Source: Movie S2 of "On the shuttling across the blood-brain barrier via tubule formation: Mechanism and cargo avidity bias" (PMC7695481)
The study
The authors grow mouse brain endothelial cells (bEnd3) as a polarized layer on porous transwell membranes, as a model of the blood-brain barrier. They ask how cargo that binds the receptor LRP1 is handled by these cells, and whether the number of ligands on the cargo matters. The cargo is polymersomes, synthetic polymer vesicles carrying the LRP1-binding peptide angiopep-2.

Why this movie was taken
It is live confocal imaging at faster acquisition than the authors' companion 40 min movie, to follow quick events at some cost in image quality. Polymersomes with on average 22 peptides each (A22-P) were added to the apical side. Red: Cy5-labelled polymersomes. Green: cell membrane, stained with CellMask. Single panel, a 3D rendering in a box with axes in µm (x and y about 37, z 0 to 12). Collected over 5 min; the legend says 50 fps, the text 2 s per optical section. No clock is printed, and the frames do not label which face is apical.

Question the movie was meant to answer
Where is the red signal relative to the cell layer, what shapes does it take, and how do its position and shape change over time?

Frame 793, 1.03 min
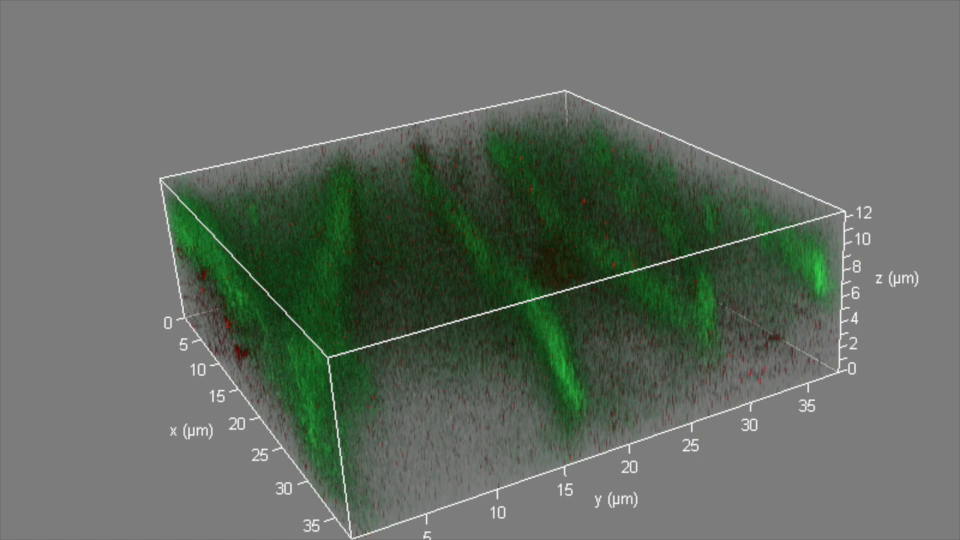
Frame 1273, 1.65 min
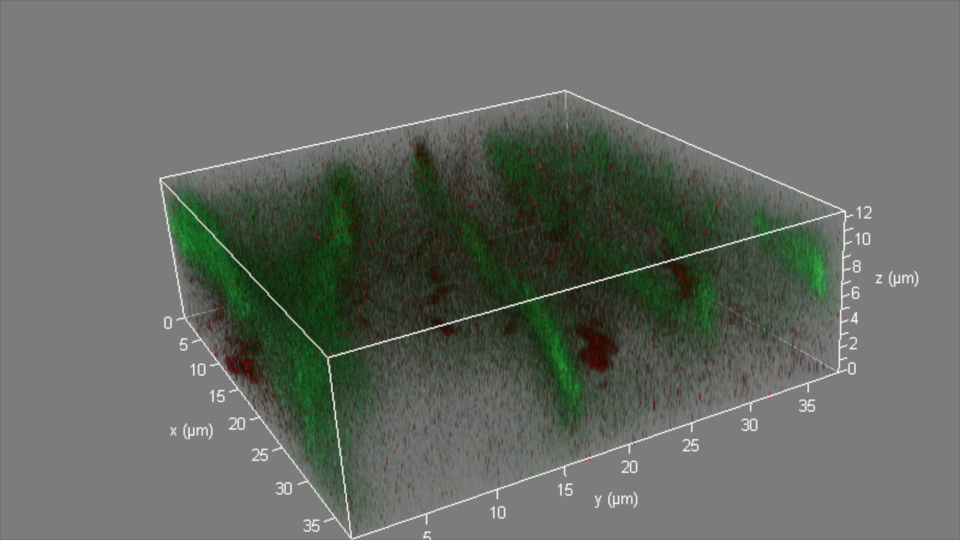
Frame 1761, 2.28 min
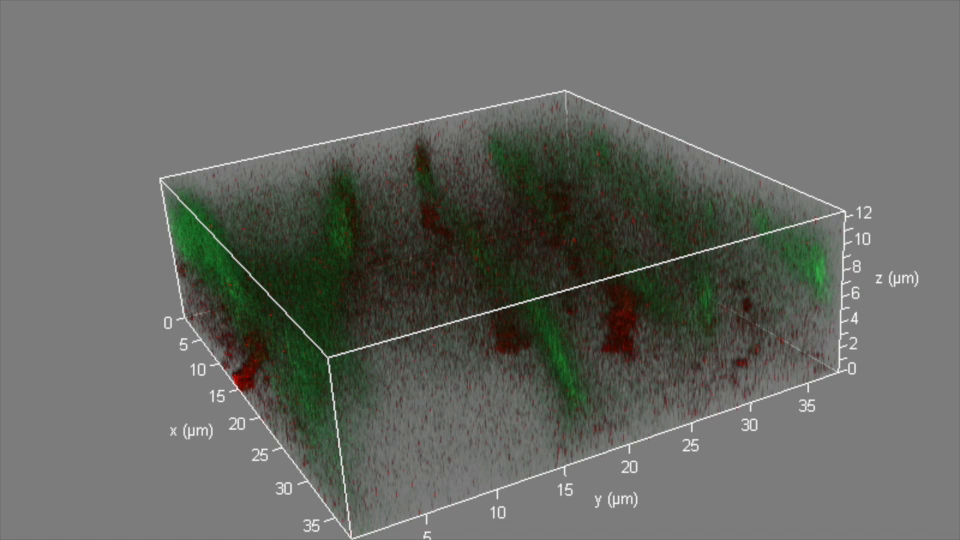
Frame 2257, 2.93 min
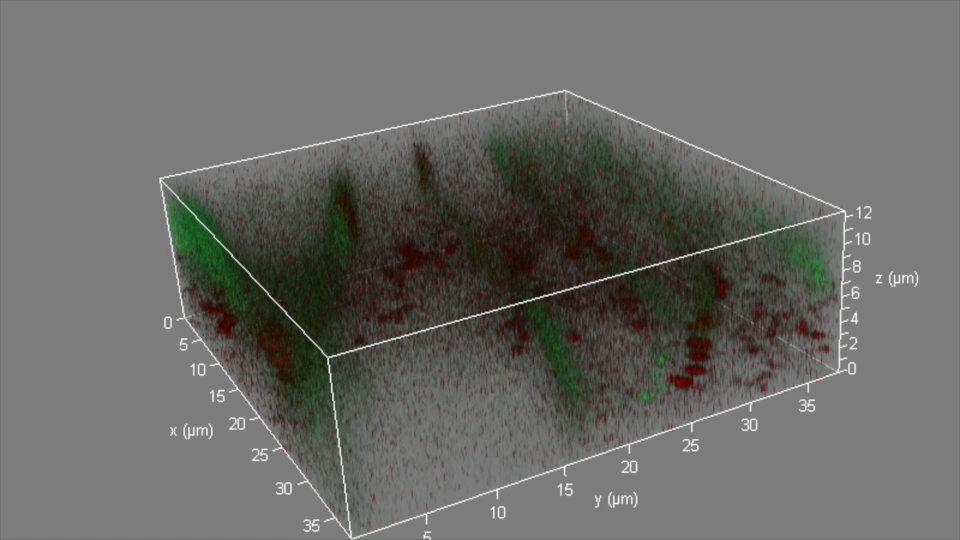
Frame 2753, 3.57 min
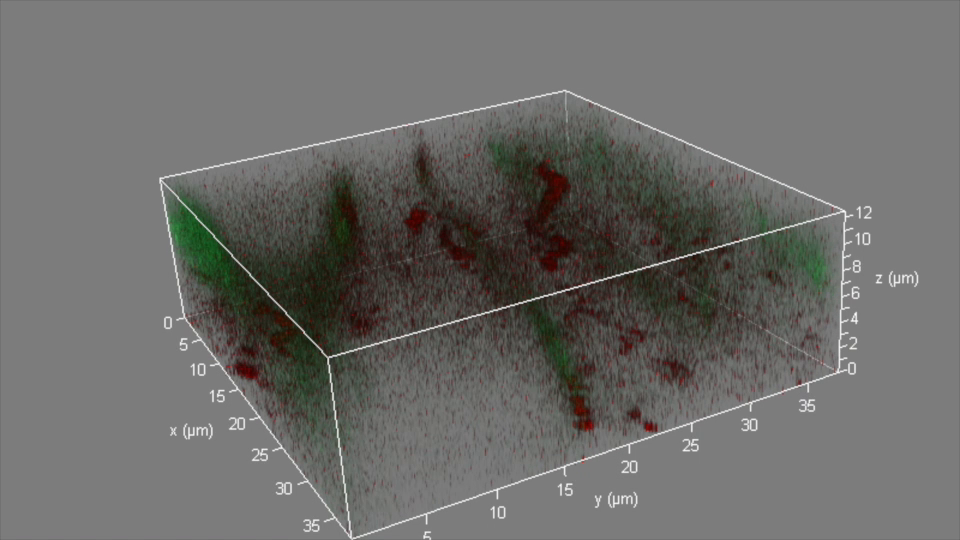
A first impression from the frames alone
Stationary Cy5-tinged spot at the far end of one cell border, unlike the mobile clusters. Seen: from about 1.0 min the far upper tip of the central ridge turns from CellMask-dominated to dark Cy5-tinged. It stays at the same point in nearly every sampled frame to about 3.4 min, while clusters elsewhere last one to about ten time points. The notes do not follow this spot. Inference: it could be a real retention site, such as LRP1-bound polymersomes at a cell-cell contact or a tricellular corner, so bound cargo would be the dim, fixed signal and not the large moving forms. It could also be constant weak Cy5 or spectral bleed-through uncovered as CellMask fades, or the opacity of the rendering.

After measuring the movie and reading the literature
Fixed red spots sit beside cell borders
While most of the labelled drug carriers come and go quickly in brain-vessel cells, three small patches in two movies turned red beside cell borders and stayed put for minutes, but the movies cannot show whether these are held carriers or an effect of the membrane dye or focus.

What the red is cannot be settled here: there is no CellMask-only, peptide-free or receptor-blocked movie, and only renderings are available.

What is seen. Most red clusters on the endothelial sheet appear, change shape and vanish. At the far end of the central cell border, red is near zero at first, is half-maximal at 1.0 min, peaks at 2.1 min and halves by 3.4 min, exceeding its flanks in every kept frame from 772 to 2650. It rises smoothly, without the jumps seen where clusters pass. The first reader treated it as one spot; a scan finds two, the other on the left border, later and longer-lived. These lie in 2 of 14 ridge pieces, and the remaining ridge pixels show no fixed red contrast. In the 40 min movie S1 one site dominates the persistent red map, beside a ridge, from about frame 50 onward. So the claim rests on three sites in two movies, not on borders in general.

Is it dim Cy5 uncovered as CellMask fades? Probably not. A two-colour opacity model predicts 8-15 grey levels at the start for a constant source; about 1 was seen. Clusters do show through equally bright green, and the tip became more opaque while green fell. The model is approximate, and its constant source also fails late, when red halves.

Evidence against bound cargo. Methods name CellMask Deep Red together with Cy5 polymersomes, and these dyes overlap (general knowledge). Red gain correlates with green loss over pixels (r = 0.64), both S2 spots fade with green, and the tip's red is centred only 1.4 px from its green, as a light-made dye product would be. Photoblueing of far-red dyes is known. The red peak slides 15-20 px, axial resolution was probably poor, and the sites lie near the volume's edges, so drift remains possible. In favour of cargo, red is offset from membrane by 12 px at the left border and 9-10 px in S1, and equal fading elsewhere gives no fixed red.

The paper describes moving clusters and tubules, repeated events at one spot, and almost no cargo in claudin-5 junctions of fixed cells; it does not report fixed border sites. The nearest opened paper shows slowly growing tracer spots at tricellular junctions of aortic endothelium. Held A22-P beside brain endothelial borders would be a new case of that known kind. I judge a real local red rise likely (75%), held polymersomes possible (about 40%), and receptor binding or a tricellular corner untested.

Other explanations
1. Dye effect (about 25-30%): CellMask Deep Red appearing in the Cy5 channel, or a light-made product that then bleaches. For: dye choice, r = 0.64, rise then fall, 1.4 px offset at the tip. Against: no red at the start when green is brightest, no fixed contrast on other ridges, offset of the other two sites. Photoblueing of far-red dyes is documented; the passages do not cover CellMask. Constant bleed-through alone: under 5%.
2. Slow drift, axial blur or rendering bringing a fixed red object into view (about 25%). For: 15-20 px slide of the peak; 10x 0.3 NA objective in Methods; sites near volume edges. Against: fixed in x, two spots with different timing (correlation -0.27).
3. Constant Cy5 uncovered as CellMask fades (under 10%): opacity model speaks against.
4. General red rise (under 10% as whole cause): roof plateaus, tip peaks and falls.
5. Stuck aggregate or debris rather than receptor-bound cargo: within the best explanation, not separable.

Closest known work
PMC7904563 (opened; nearest): live FITC-avidin spots grow where three or more borders meet under aortic endothelium. Same: fixed spots growing over minutes at borders. Differs: small tracer, captured beneath the cells, many sites, other cell type; it says particles >20 nm normally do not pass junctions. Left as new: possible dwell of a vesicle-sized LRP1 cargo beside brain endothelial borders.
PMC7695481 (source, opened): same cells and cargo, only moving events described.
PMC6177192 (opened): angiopep-2 liposomes on bEnd.3, periphery at 4 C, perinuclear at 37 C; end-point; no fixed border spots in the passages read.
PMC11543600 (opened): photoblueing artefacts in confocal; supports rival 1.
PMC8882007, PMC12500928: seen in search only, not opened.

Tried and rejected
Constant bleed-through: rejected (R' about 0 at the start with G' 54). Pure unmasking: disfavoured. Frequent cluster visits: low detrended variation. Uniqueness of the tip: rejected. First S1 test with R minus G found nothing because cyan swamps red, discarded as insensitive; raw and slope-corrected R found one site. S3: no borders. Tricellular corner: no third border resolved. General property of borders: rejected, other ridge pixels show no fixed red contrast.

